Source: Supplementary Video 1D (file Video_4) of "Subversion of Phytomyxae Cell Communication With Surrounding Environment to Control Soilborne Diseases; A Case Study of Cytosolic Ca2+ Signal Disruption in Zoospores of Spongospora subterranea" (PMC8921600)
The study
S. subterranea infects potato roots by means of swimming zoospores (about 4.8 µm across, with one short and one long flagellum). The authors expose zoospores to compounds that interfere with calcium signalling and examine swimming, chemotaxis, root attachment and root infection.

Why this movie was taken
It is one of three replicate recordings, each of a different zoospore, for one treatment, probably 5 µM trifluoperazine, a calmodulin antagonist. Zoospores were suspended in the solution for 10 min, then filmed in a chamber about 0.18 mm deep. Single panel, phase contrast, 400x, no fluorescent marker. An individual zoospore was brought into focus; the paper does not identify the other objects in view. Recorded at 59.94 frames per second; analysed clips were standardised to 30 s, but the duration of this file is not stated. No clock or scale bar.

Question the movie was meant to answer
How does a zoospore move in this solution, in path and in speed?

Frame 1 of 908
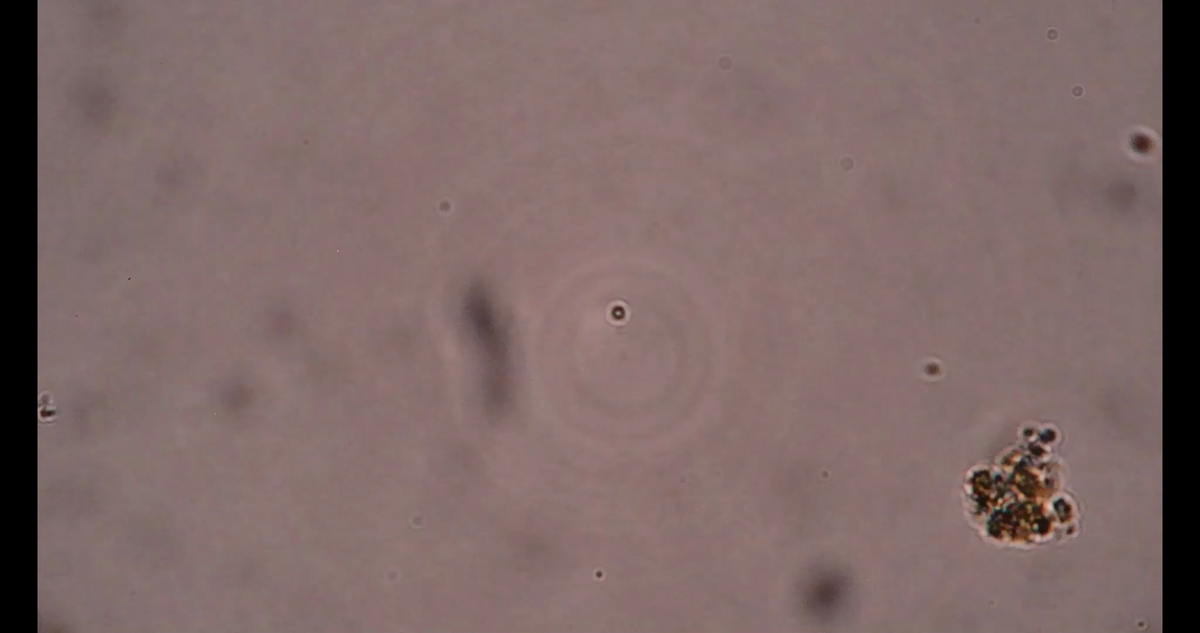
The small round cell in sharp focus near the centre is probably the chosen zoospore, the swimming stage that carries *Spongospora subterranea* to potato roots. A zoospore has no cell wall and swims with two unequal flagella, spending stored energy to find a root before it encysts. Dynein motors bend each flagellum. In other flagellates such as *Chlamydomonas*, calcium, partly through calmodulin, adjusts beat waveform and the balance between flagella, and so steering. If this is the trifluoperazine treatment, the drug has already had 10 minutes to block calmodulin, and the movie asks whether the cell still propels itself and holds a course.

At this moment the cell body is compact and nearly circular, with a dark rim, a bright centre and an intact phase halo, so there is no sign of lysis. Roundness alone cannot separate a swimmer seen end-on from a stalled or encysting cell. The flagella are not resolved, and one frame says nothing about beating or speed.

The brown, lobed cluster nearby resembles a sporosorus, the aggregate of resting spores from which zoospores are released, though it could be root or soil debris. The other small round bodies may be further zoospores, cysts or particles; movement will help sort them.

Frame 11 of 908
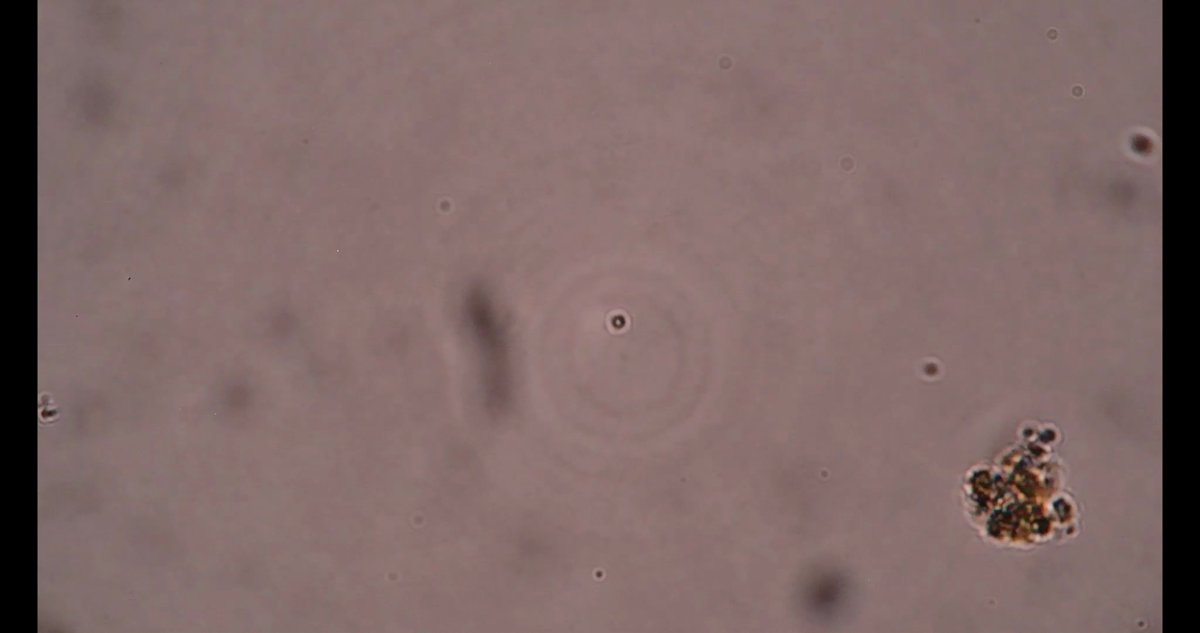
The zoospore is swimming under its own power, so its flagella are still beating, although neither can be resolved. It advances by a little over half its body diameter, about 2.8 µm if the body is 4.8 µm across. If this file is one of the 30 s clips, its 908 frames run at about 30 per second, half the recording rate; the step then takes about 0.33 s, or 8–9 µm/s. Brownian motion would typically move a cell this size about 0.3 µm in that time, and the lobed cluster and nearby particles move 0.5 µm or less, which argues against stage drift or bulk flow. At this scale water drag stops a cell almost instantly, so steady progress needs continuous thrust.

This weakens the stalled or encysting reading of its round outline. If trifluoperazine is present, it has not abolished dynein-driven beating in this cell. The path bends only slightly so far and is too short to judge steering. The bright centre shifts slightly within the body, perhaps because the cell is rolling or tilting. The other small round bodies show no clear travel, so they are probably cysts, inactive zoospores or debris.

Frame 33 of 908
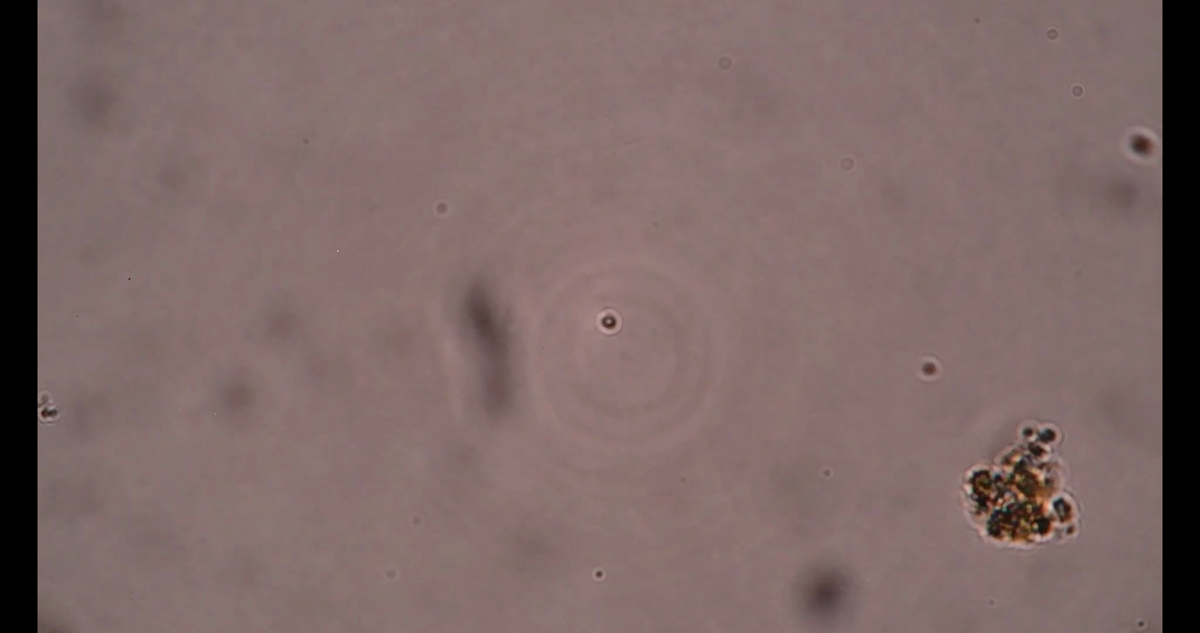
The zoospore turns clockwise and slows, so the nearly straight path in the last note was only a short segment. Over about 0.73 s its heading swings through roughly a quarter circle. It keeps up 8–9 µm/s for the first 0.3 s, then falls to about 3 µm/s and makes only about 1 µm of headway in the last 0.4 s. Its net displacement is about 3 µm, or 4 µm/s overall, and its path about 4 µm. The lobed cluster stays fixed and small free particles shift about 1 µm or less in different directions, so bulk flow is unlikely, though the last slow steps approach what diffusion could give.

The bend probably reflects uneven thrust from the two flagella, or body rotation along a tight helix. Swimming in depth could also hide some progress; the cell remains close to focus. Calmodulin inhibition could disturb that balance, but brief turns and slowing can also occur in untreated swimmers. The intact outline gives no sign of lysis; repeated looping would better support a steering defect.

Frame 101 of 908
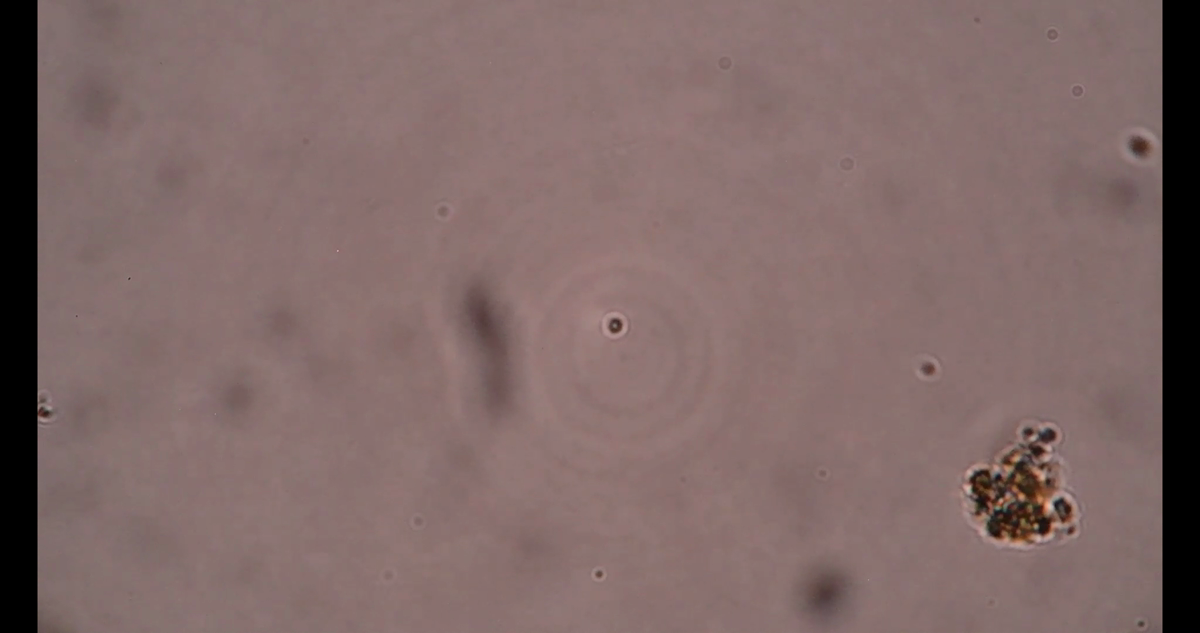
The zoospore is still propelling itself, but it now circles almost in place. Over about 2.3 s it swings out, turns over the top of an arc and comes back, always bending clockwise, through nearly three-quarters of a turn. The arc is about one body diameter across. It covers roughly 12–14 µm of path, near 6 µm/s, yet ends only about 2 µm from where it started. The slowing in the last note was therefore a slack stretch within a turn, not a failure of the motors.

A steady turn in one direction suggests a persistent imbalance in thrust between the long and short flagella. Calmodulin inhibition could cause this by fixing the beat in an asymmetric form, but that is a guess. Swimming close to a glass surface also makes many microswimmers circle, and a tight helix seen end-on would look similar, although the cell's steady focus argues against much travel in depth. One partial loop strengthens the case for poor steering; repeated loops and the water controls would test it.

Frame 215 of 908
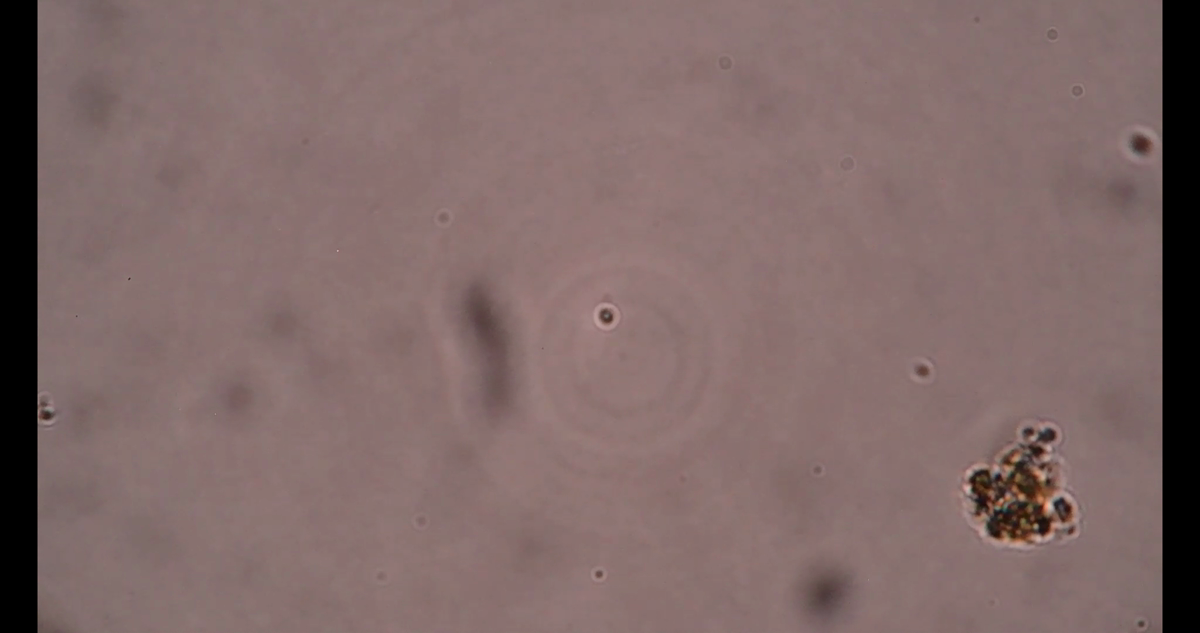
The zoospore now circles repeatedly, so the partial loop in the last note was not a passing turn. Over about 3.8 s it completes roughly one and a third clockwise turns, coming back to within about 0.2 µm of the same point after 2.6 s. The loops are roughly three-quarters of a body diameter wide, tighter than before, and their centre hardly moves. The cell covers about 14–16 µm of path, near 4 µm/s, without going anywhere. Diffusion would typically shift it only about 1 µm in that time and would not draw closed loops, so the flagellar motors are still working, but their thrust is not converted into travel.

A repeated loop of the same handedness suggests a fixed asymmetry in flagellar beating rather than random reorientation, which fits disturbed calmodulin control but does not prove it. The nearly stationary centre also raises another possibility: a flagellum stuck to the glass could make the cell pivot. Either way, a zoospore moving like this would explore almost no water in search of a root.

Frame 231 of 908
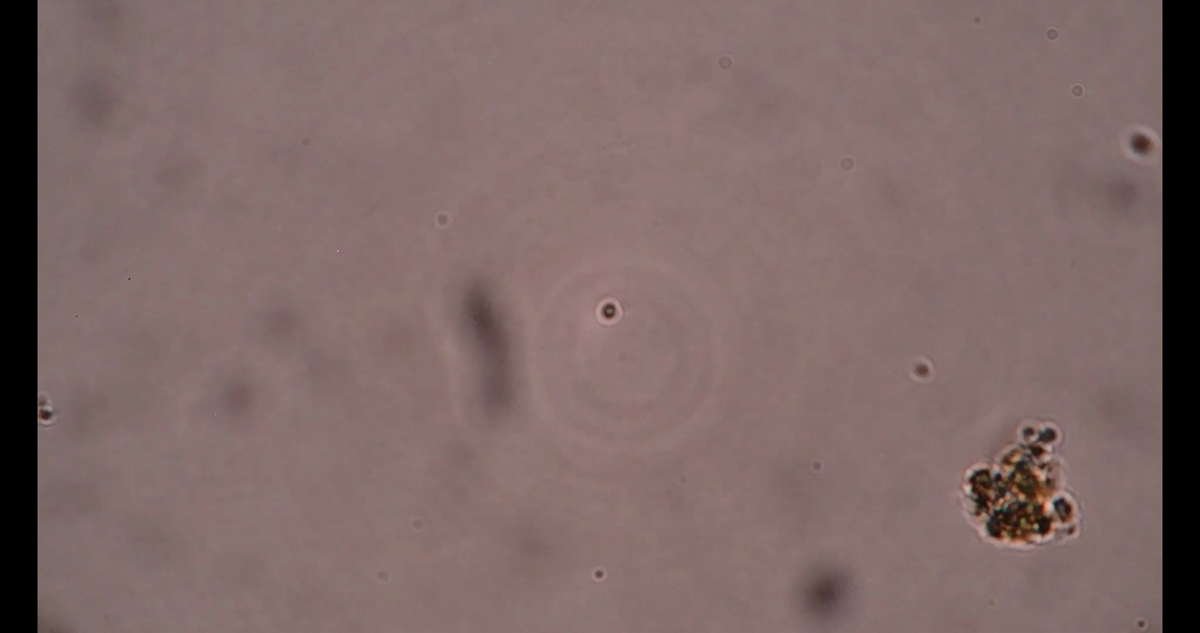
The zoospore barely moves for most of this interval, then lurches forward, so its thrust along the loop is uneven. For about 0.33 s its position changes by only about 0.5 µm, little more than diffusion would give. In the last 0.2 s it advances about 1.5 µm, briefly near 7 µm/s. The net shift over 0.53 s is nearly 2 µm, close to what the earlier 4 µm/s average would give, so that average probably blends slow stretches with short bursts.

The lobed cluster stays fixed, which rules out stage drift. The pause could mean the flagella briefly stopped or opposed each other, or that the cell turned or moved slightly in depth, where travel does not show. A tethered flagellum could also hold and release it. Uneven beating would fit disturbed calcium–calmodulin control, but one pause this short cannot separate these. The interval covers only about a fifth of a turn, so it neither confirms nor breaks the circling. The sharp, intact outline shows no sign of lysis.

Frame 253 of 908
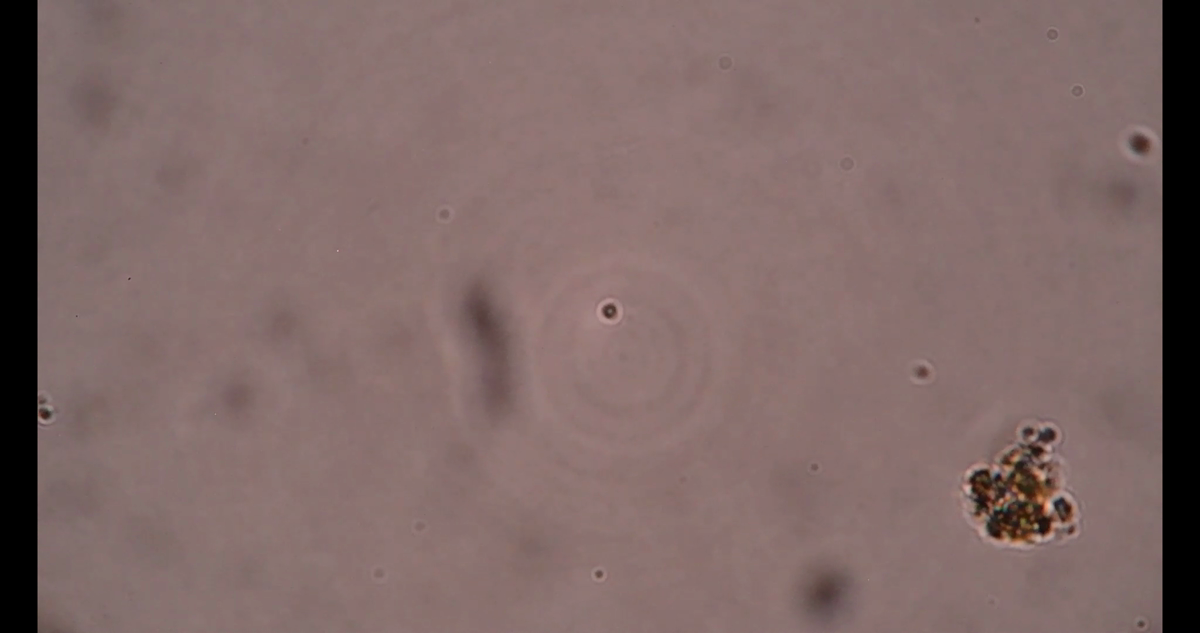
The zoospore has stopped making headway. Over about 0.73 s it wavers by up to about 1.5 µm and ends almost exactly where it began, while smaller free particles shift about 0.7 to 1.8 µm in unlike directions. Diffusion alone would typically give about 0.5 µm, so these frames show no clear net thrust. At the earlier pace it should have covered about a quarter of a turn.

The lurch in the last note did not restart the loop, so the circling is intermittent rather than steadily timed. The flagella may have paused, may be beating against each other, or may be held by the glass; swimming straight along the optical axis is less likely because focus stays sharp. Faulty calcium–calmodulin control could cause stop-and-go beating, but so could early preparation for encystment. The body remains compact and intact, and 0.73 s is too short to call a permanent stop.

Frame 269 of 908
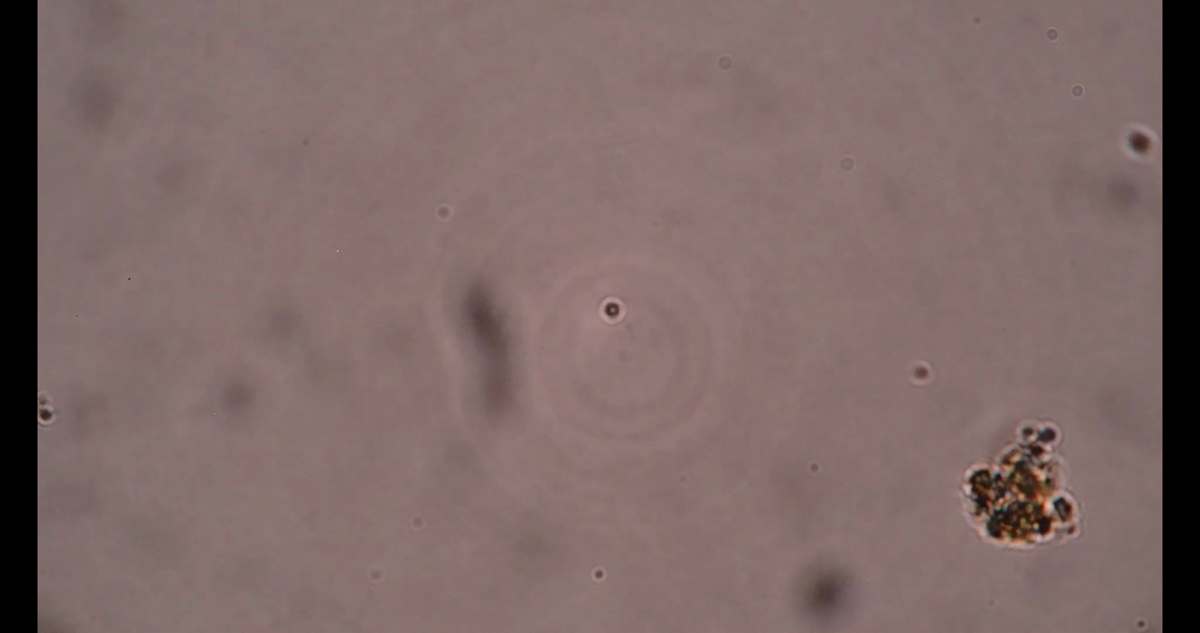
The zoospore still makes little headway, but it is probably not idle. It creeps about 1 µm in 0.53 s, near 2 µm/s, about half its looping pace and roughly twice what diffusion would typically give. A faint speck just outside its halo also swings clockwise around it by about 30°. If that speck is attached to the cell, as a flagellum tip or a clinging particle would be, the body is turning several times faster than diffusion would turn it, and in the same sense as the earlier loops. The speck could instead be a loose particle carried by flagellar currents. Several free particles shift in different directions, so flow is not clearly carrying the cell.

The cell has now been slow for about 1.3 s, roughly half its former loop time, so the circling was interrupted. Rotation without travel would suggest that at least one flagellum still beats. In *Phytophthora* zoospores, the body rotates and slows while one flagellum stops and the other keeps beating (PMC9068220), though that organism is only distantly related. Disturbed calmodulin control or a flagellum held at the glass remains possible. The unchanged, intact outline shows no visible lysis, but cannot reveal whether encystment has begun.

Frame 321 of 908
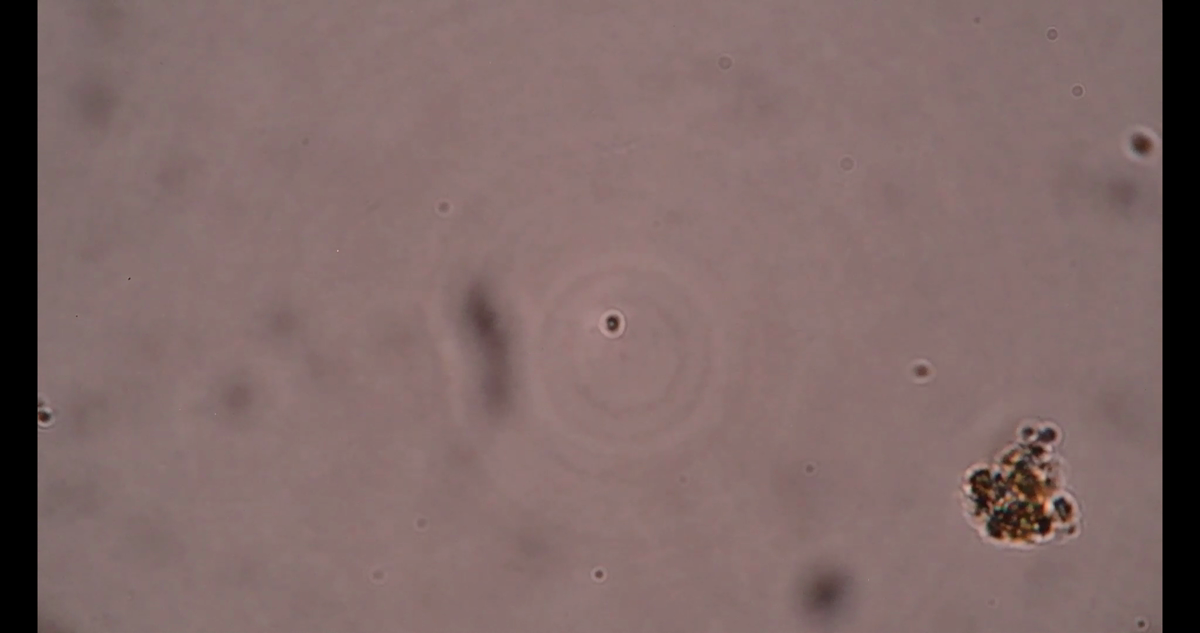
The zoospore is travelling under its own thrust again, so the pause was reversible and early encystment is now a weaker explanation. Over about 1.7 s it advances roughly 4 µm, near 2.5 µm/s, in small steps that keep the same general direction. Diffusion would typically shift a cell this size by only about 0.8 µm in that time. Free particles move less and in different directions, so flow is not carrying it.

The motion has not returned to its earlier pattern. At the former pace of about 2.7 s per turn the cell should have gone through nearly two-thirds of a loop, but its path is nearly straight, with only a slight sideways waver. The faint speck outside the halo meanwhile keeps moving clockwise, through about a third of a turn, from one side of the cell past its rear to the other. If it is attached, the body's rotation has outlasted the circling of its path. If it is loose, it probably reports the current drawn around the cell. The body looks alternately round and slightly oval, perhaps from rolling or tilting. Weak or partly opposed flagellar beating probably explains the slow progress; disturbed calmodulin control could cause this, but a loosely held flagellum remains possible.

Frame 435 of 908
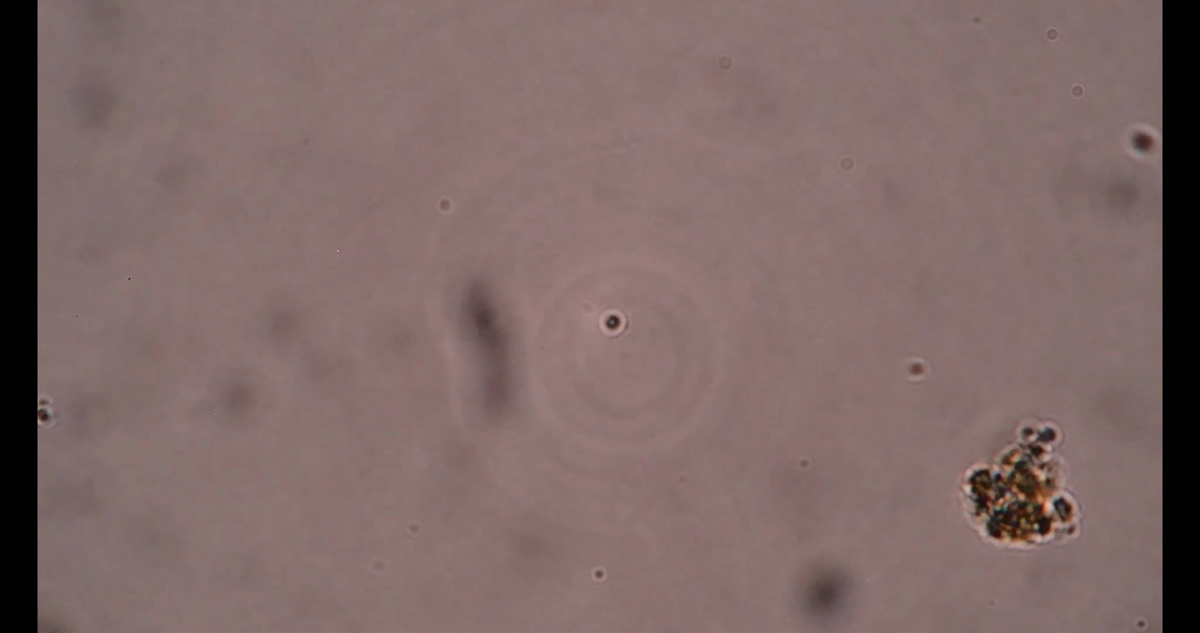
The zoospore is circling again. After about 0.7 s of little progress it swings through almost one full clockwise turn in roughly 3.1 s and returns to within about 0.3 µm of where the interval began. The loop is about 4 to 4.5 µm across, nearly one body diameter. Its path is about 12–14 µm, near 4 µm/s while looping, with almost no net travel. Nearby free particles drift 1 to 3 µm without looping, so the cell supplies this motion.

The turning bias has survived the pause; the nearly straight stretch was a temporary departure. A lasting asymmetry between the two flagella probably sets the handedness, while varying beat strength makes the pace uneven. Disturbed calmodulin control could contribute, but wall-induced circling or a flagellum loosely held by the glass would also fit. Renewed swimming and an intact outline further weaken the idea of early encystment. A tiny particle now lies just off the halo and hardly moves while the zoospore circles beside it. The cell spends energy yet searches almost no new water.

